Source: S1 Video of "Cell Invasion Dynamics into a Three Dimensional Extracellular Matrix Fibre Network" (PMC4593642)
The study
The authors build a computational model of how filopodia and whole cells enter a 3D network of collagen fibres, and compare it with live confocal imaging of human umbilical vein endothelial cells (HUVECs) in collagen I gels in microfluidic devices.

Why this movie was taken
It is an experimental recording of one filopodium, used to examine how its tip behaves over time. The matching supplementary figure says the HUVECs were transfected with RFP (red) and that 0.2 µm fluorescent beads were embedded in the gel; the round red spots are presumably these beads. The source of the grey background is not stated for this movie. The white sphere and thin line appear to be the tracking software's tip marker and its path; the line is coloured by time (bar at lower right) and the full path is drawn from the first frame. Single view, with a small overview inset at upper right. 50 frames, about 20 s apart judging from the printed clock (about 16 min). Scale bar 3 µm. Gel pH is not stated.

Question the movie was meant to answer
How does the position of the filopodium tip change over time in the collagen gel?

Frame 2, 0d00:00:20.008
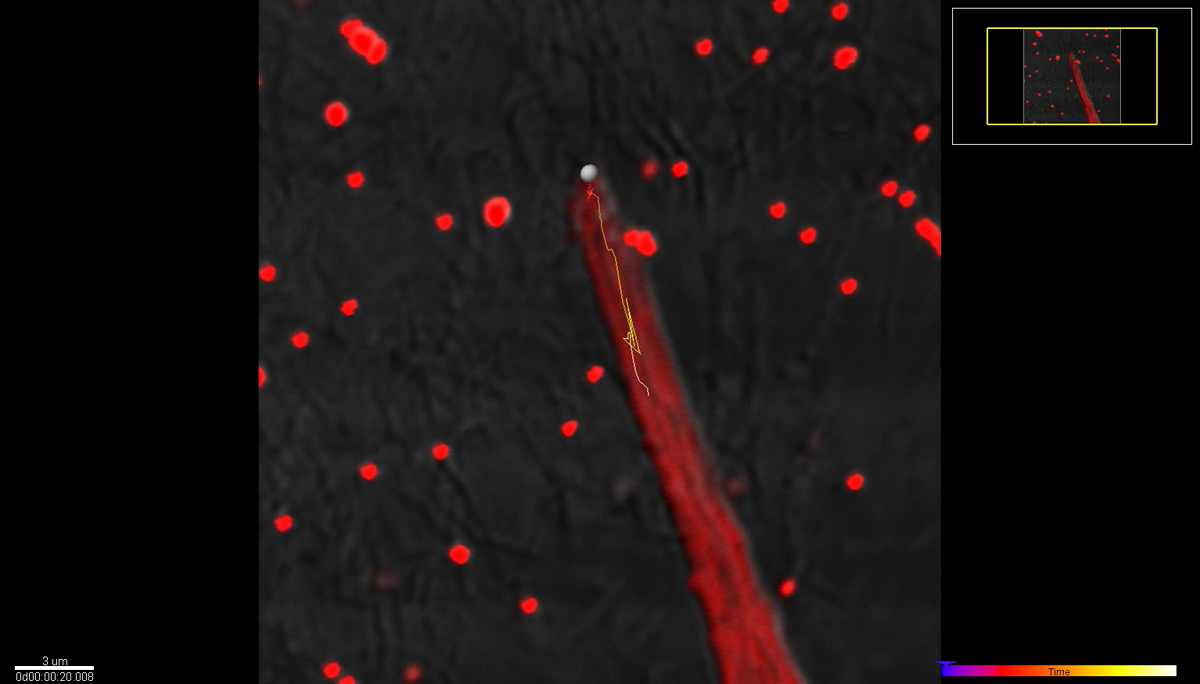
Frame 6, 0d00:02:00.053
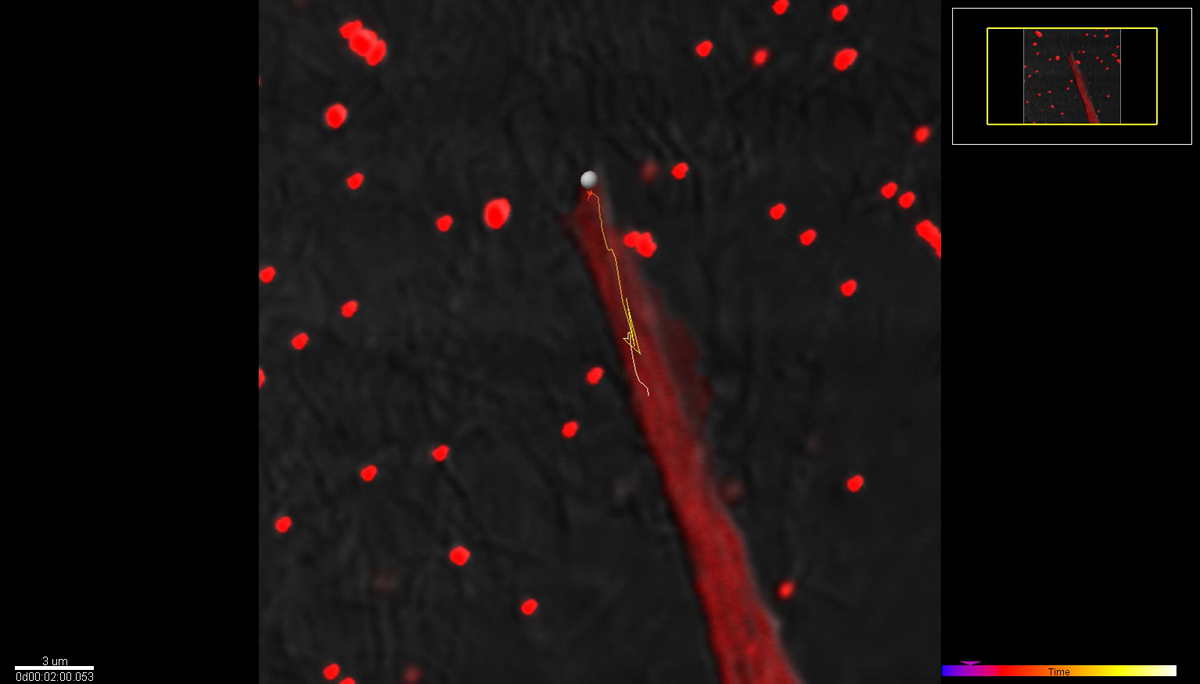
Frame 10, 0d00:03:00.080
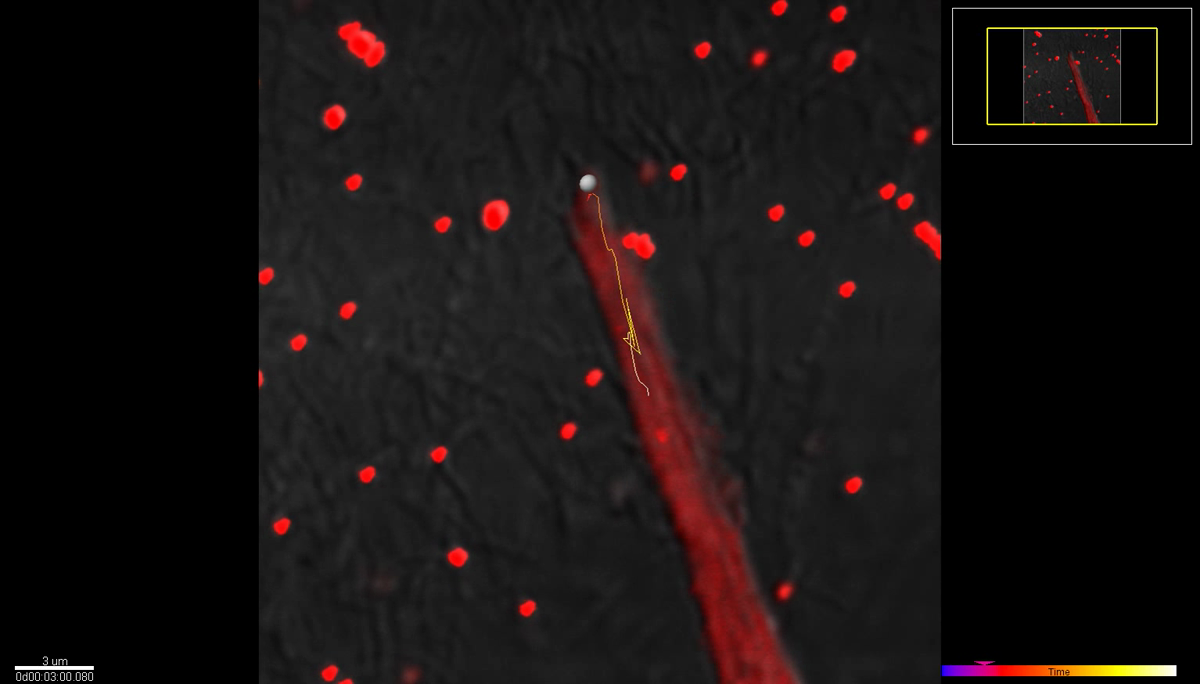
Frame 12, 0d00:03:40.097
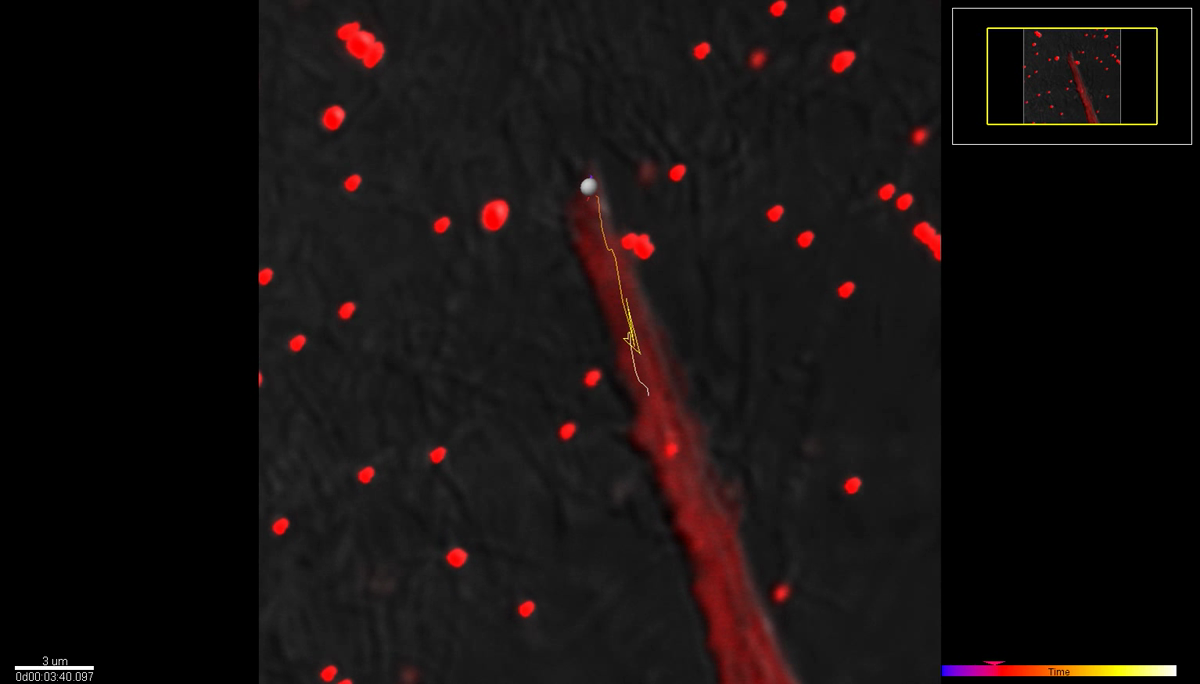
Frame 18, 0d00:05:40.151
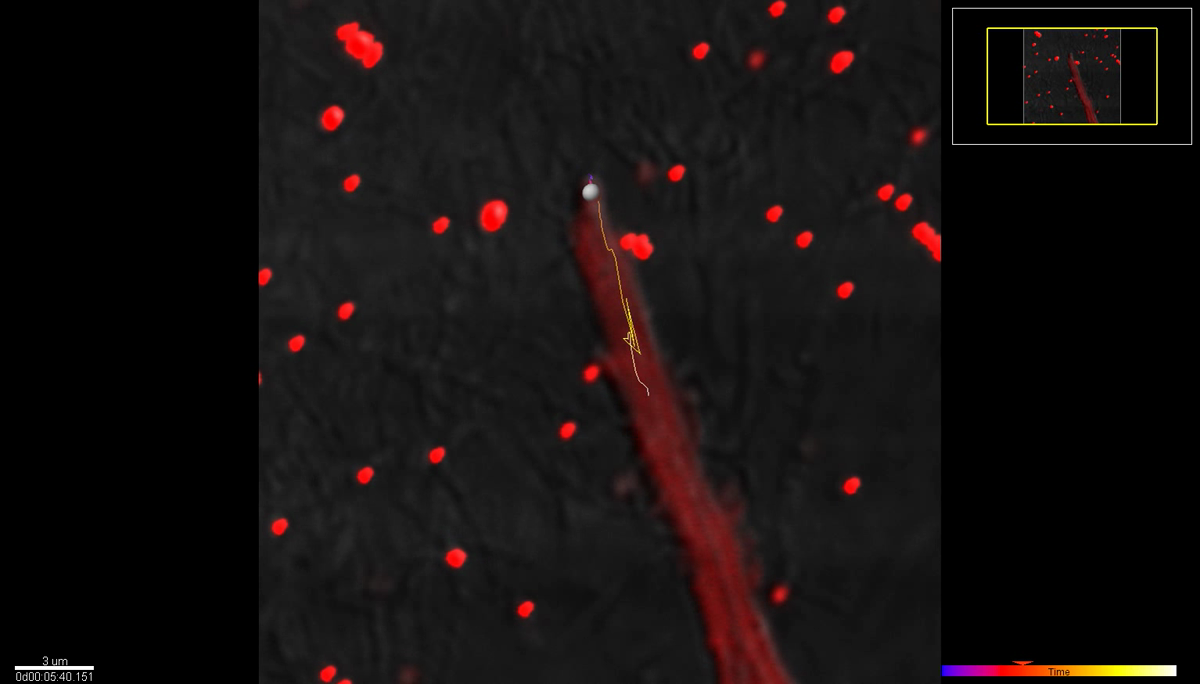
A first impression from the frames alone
Two matrix markers on one flank move in and then out together, possibly tracking shaft calibre rather than traction. Seen: beyond the shared drift, the dim spot and the rear bead both creep toward the shaft by very roughly half a micrometre up to about frame 40. Both then move outward by a few tenths of a micrometre by frame 50. The dim spot across the shaft hardly moves. The notes treated the early inward motion of the rear bead alone and favoured traction. The shaft also looks narrower mid-movie and wide again late, so the spots may follow the wall of a collagen channel that relaxes inward as the shaft thins and is pushed out as it swells. Inference: the beads would then report local cell volume or pressure and not pulling. Against a pure calibre effect, the flap begins swelling near frame 33 while the rear bead is still moving inward. Adhesive pulling may therefore contribute.

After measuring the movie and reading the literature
Collagen moves in, then out, beside retracting protrusion
In one blood-vessel cell, collagen on both sides of a thinning, retracting protrusion crept inward, and one marker bead moved in by about 0.6 micrometre and then back out and toward the cell body as the cell swelled around it; whether thinning, pulling or both moved the collagen cannot be told from this recording.

The protrusion retracts, thins and finally swells on its right flank. The first reader saw two markers there move in and then out while the other flank stayed still, and asked whether they follow shaft thickness rather than pulling. The deciding experiments (z-stacks, a relaxed reference, myosin or osmotic perturbation) do not exist here, so cause is untested. All of this is one cell.

Two parts of the observation fail or weaken. The opposite flank is not still: its dim spot, an in-focus bead and the collagen texture all move toward the shaft by frames 28-33. And only 1 of 2 same-flank markers has a reliable full path. The dim spot moves in about 0.27 µm early, then is lost in the swelling during a field-wide focus change.

The rear bead is secure. Distant beads scatter by at most 0.35 px; this one moves 17 px (0.64 µm) toward the axis by frame 42 and 0.34 µm back out by frame 50. Its last move is mostly along the shaft, 0.54 µm toward the cell body.

Is it a gauge of thickness? Over frames 2-32 the right wall and the bead shift in by the same net 10 px. That shared trend is the only firm support. Finer coupling is not established: detrended r is 0.65 at one edge threshold but 0.06 at a stricter one, frame-to-frame r lies between -0.23 and 0.23, and one motionless far bead reaches 0.40-0.50. Over frames 33-42 the bead goes in another 0.25 µm while the wall baseward of it changes by 0.5 px or less and the edge at and tipward of its level bulges out, the reader's own refuting condition; the left wall did still move in about 4 px. Over frames 42-50 both end further out, but the bead lies within the projected swelling and may be carried by the cell.

I favour ordinary coupling: an attached, thinning, retracting protrusion draws matrix in from both sides and a late bulge shifts the bead. Adhesion and contraction are inferred; elastic release remains possible for the early phase.

S1 Fig shows this cell but plots only tip speed. The paper says beads move away in the retractile phase; here the rear bead moves in until about minute 14. This is not new: PMC6946139 reports beads moving toward HUVEC protrusions during retraction in collagen. What is left is one bead whose inward shift first matches, then parts from, the shaft wall. S13 and S14 could not test it (0 of 2).

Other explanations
1. Pure calibre or pressure gauge (about 15%). For: equal net bead and wall shift over f2-32, raw r 0.97; detrended r 0.65 at the usual threshold, 0.61-0.64 after quadratic or focus correction; both reverse by f50. Against: detrended r falls to 0.06 at a stricter edge threshold; a far control bead that did not move reaches 0.40 (0.50 with quadratic detrending); the opposite-flank bead gives raw -0.91 (also trend) but only -0.13 detrended. Inward motion continues with a static or outward wall over f33-42; detrended r with the wall 0.27 over f33-42 and -0.29 over f42-50. The late motion is mostly along the shaft.
2. Pure traction, no wall role (about 15%). For: f33-42 and the weak step coupling. Against: needs a separate cause for the late outward step; not separable in f2-32.
3. Focus or z-drift artefact (about 10% for the pair, under 3% for the rear bead). For: focus change at f36-42. Against: 17 px move; in-focus beads stable.
4. Late phase: bead carried by cytoplasm or membrane and not reporting matrix. Bead is inside the projected flap by f45-50; outward texture motion is confined to the immediate neighbourhood of the bead. Compatible with the best explanation; not separable without z.

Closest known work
PMC6946139 (opened), nearest: HUVEC sprouts in bead-loaded collagen. Beads move away during extension and TOWARD the protrusion during the main retraction, read as contractile pulling; local displacement also correlated with sprout volume change. Same: cell type, gel, inward motion on retraction. Differs: whole sprouts; in what I read, no bead-versus-wall comparison on one shaft and no lateral swelling that reverses a bead. That is all that is left as new, from one bead.
PMC9098560 (opened): bladder cancer cells push and pull collagen, with lateral pulling, relaxation and side blebbing.
PMC9523704 (opened): protrusion extension displaces basement-membrane matrix in steps; not swelling of a retracting shaft.
PMC11338266, PMC2764386 (abstracts only, not opened).

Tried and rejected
Centroid tracking of the same-flank dim spot slid onto the shaft; replaced by band-pass peaks. Edge estimates at flap level were erratic; walls re-measured baseward of the bead. Step-by-step wall-bead coupling: not supported, since it depends on edge threshold, is near zero frame to frame, and one far control bead gives 0.40-0.50; the circular-shift result of a check (no shift matched) is therefore not relied on. Grey-texture displacement after f33 discounted because the far background also shifted 2-4 px. S13/S14 bead drift too noisy to test near-shaft motion. Pure calibre rejected for f33-42.

